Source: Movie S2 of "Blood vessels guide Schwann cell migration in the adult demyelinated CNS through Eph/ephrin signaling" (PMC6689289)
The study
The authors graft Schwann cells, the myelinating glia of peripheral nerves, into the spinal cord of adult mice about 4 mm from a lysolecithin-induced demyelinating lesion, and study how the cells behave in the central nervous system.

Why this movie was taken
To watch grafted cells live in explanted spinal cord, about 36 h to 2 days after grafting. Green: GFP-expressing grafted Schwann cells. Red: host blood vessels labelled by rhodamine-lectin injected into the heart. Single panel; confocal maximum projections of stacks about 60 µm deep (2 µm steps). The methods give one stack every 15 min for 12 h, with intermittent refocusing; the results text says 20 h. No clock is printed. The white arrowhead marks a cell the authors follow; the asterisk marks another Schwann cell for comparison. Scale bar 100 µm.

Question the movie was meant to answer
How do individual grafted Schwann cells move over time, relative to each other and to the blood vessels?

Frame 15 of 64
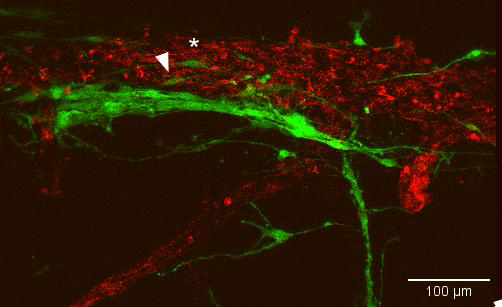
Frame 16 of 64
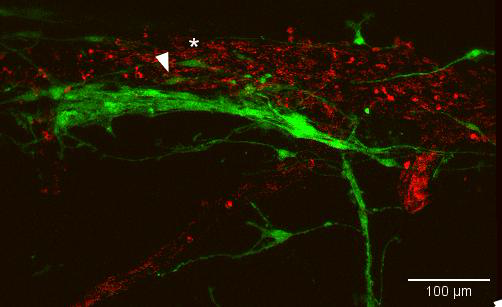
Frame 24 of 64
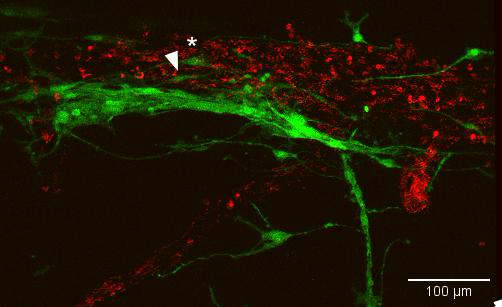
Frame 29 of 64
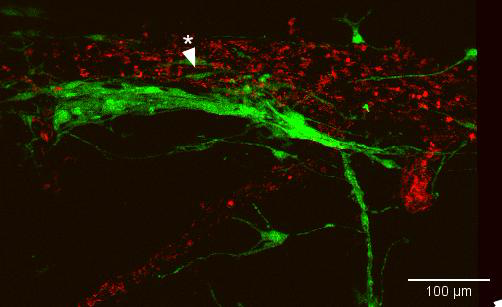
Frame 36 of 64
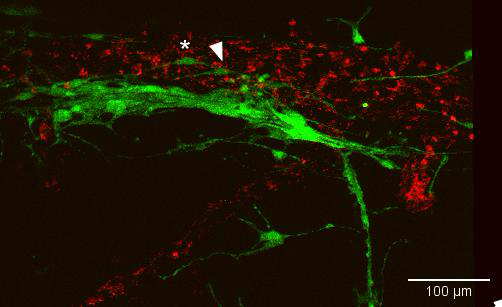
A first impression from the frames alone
The asterisk cell reverses direction when the migrating cell draws level. Frames: against the stable bright knob on the cord's lower edge, the asterisk cell creeps roughly 9 µm in the arrowhead cell's direction up to about frame 26. It then moves back roughly 10 µm by frame 35 and keeps drifting that way. The turn coincides with the arrowhead cell, preceded by its thin leading process, drawing level 15-20 µm away. The notes call this drift small and do not link its onset to the passage. Known: Schwann cells can repel one another through N-cadherin-dependent contact in culture (PMC11052573). Inference: contact by a thin process may redirect a neighbour without stopping the passing cell. This is one pair, so coincidence is possible.

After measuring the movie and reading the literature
Slow grafted cell backs up as neighbour passes
One nearly stationary grafted Schwann cell on a spinal cord blood vessel crept one way and then shifted about 9 µm back just as a faster cell drew level, but another cell in the same movie also turned round at that time with no cell passing it, so a causal link is not shown.

The causal claim cannot be tested properly here: there is one passage, one asterisk cell, and only flattened stacks. The test that could be run, looking for reversals without a passer-by, went partly against it.

The movie follows a grafted Schwann cell (arrowhead) that leaves a chain, crosses a wide vessel and joins another group. A second cell (asterisk) on the vessel is described by the authors only as less motile. The claim is that it reverses as the first draws level.

The reversal is seen. The body moves from x=190.9 (frame 10) to 194.9 (frame 27), then to 187.0 by frame 35, about 9 µm back, and both body ends shift. Vessel texture around it stays still, so the stabiliser, active in frames 25-31, does not account for it alone. Several green landmarks drifted left by 1.4-3.6 px, so part of the step may be shared deformation. The forward creep is weaker than stated; much is a jump at frame 5-6.

The timing is also seen. The arrowhead cell stalls, runs, and passes at frame 28 about 18 µm away. The turn is at frame 28 ± 2; the drawn arrowhead hides part of the cell then.

The cause is untested. Of 8 objects tracked, 2 reversed: the asterisk cell and an upper-left cell with no passer-by, which also peaked at frame 28 and whose reversal was larger, though its return was slower. Six unpassed objects did not reverse, which favours the claim, though several are barely moving. Processes nearly meet before the turn. The right process weakens in frames 35-41 as contact inhibition would predict, but is bright again in 42-54 and a thin link toward the arrowhead cell's group is visible to the end. The asterisk cell moves left again in frames 55-64 with no cell passing, although that link remains.

I favour ordinary soma wandering plus coincidence (about 55%). Contact redirection, mechanical recoil and tissue or focus artefact each stay open at about 15%. The fast step exactly at passage is the main evidence against coincidence; the shared frame-28 peak keeps an imaging cause alive.

The source text and figures examined do not report the reversal. Repulsion on contact (PMC11052573) and spontaneous change of direction (PMC3522601) are both known in culture. What is left is one small event in adult cord tissue, cause unknown.

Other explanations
1. Redirection by contact (contact inhibition of locomotion); about 15%. For: turn at f28 ± 2, the draw-level frame; the short upper-right protrusion is gone by f33-34; the ridge on the right weakens to 2.4-5 units at x 204-212 in f35-41 from about 5-10 in f12-23; repulsion between cultured Schwann cells is established. Against: that ridge is back at 6-10 units in f42-54 and a thin link toward the arrowhead cell's group is visible to f64, so no lasting separation; overlap precedes the turn; another cell turned unpassed; n=1; a projection about 60 µm deep cannot show contact.
2. Mechanical recoil, or a pull through shared processes, as the other cell runs forward; about 15%. For: moves simultaneous and opposite; processes appear linked afterwards. Against: vessel texture does not move and the shift is not recovered.
3. Tissue deformation, refocusing or registration; about 15%. For: refocusing is in the Methods; a one-frame jump at f5-6 moved the asterisk cell 5 px and the upper-left cell 11 px; both cells peak near f28, within the f25-31 stabiliser shift; their 3-frame steps correlate, r=0.69; other green landmarks drift left. Against: vessel red is stationary and the asterisk shift is at least twice that of most green landmarks. It may supply part of the amplitude.

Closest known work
PMC11052573 (passages opened), nearest for the contact reading: cultured Schwann cells on contact nearly always retract the protrusion and change direction, through N-cadherin presenting Slit2/3. Same: encounter with change of direction. Differs: culture, visible contact, separation. It also says N-cadherin-knockdown cells frequently change direction without contact.
PMC3522601 (passages opened), nearest for the favoured reading: isolated cultured Schwann cells spontaneously change form and direction; 12.5-14.3% reversed soma translocation under a control (DMSO) gradient. Differs: culture, no neighbour.
PMC6689289 (source, opened): cell called only "less motile".
PMC5550979 (abstract only): Eph/ephrin repulsion in other cells.
Left as new: one event in adult spinal cord explant of a Schwann cell reversing as another overtakes it, cause unknown.

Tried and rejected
Tests the causal claim needs: (a) true contact in 3D: cannot be run, only projections are available; (b) clustering of reversals around passages: cannot be run, 1 passage; (c) N-cadherin or Eph/ephrin blockade: no such movie; (d) absence of reversal in unpassed cells: run, failed in 1 of 7 objects, and that one peaked at the same frame; (e) turn following first process overlap: overlap came earlier; (f) retraction and separation: weakening at f35-41 but link visible later.
Rejected: whole-image drift as sole cause; brightness-only shift (both edges move); arrow occlusion as sole cause (frames before and after differ by 7 px). Discarded: kymographs on wrong rows, failed 'redlocal' tracker, first arrowhead-cell track that locked onto the cord, coarse glyph positions in the other movie.

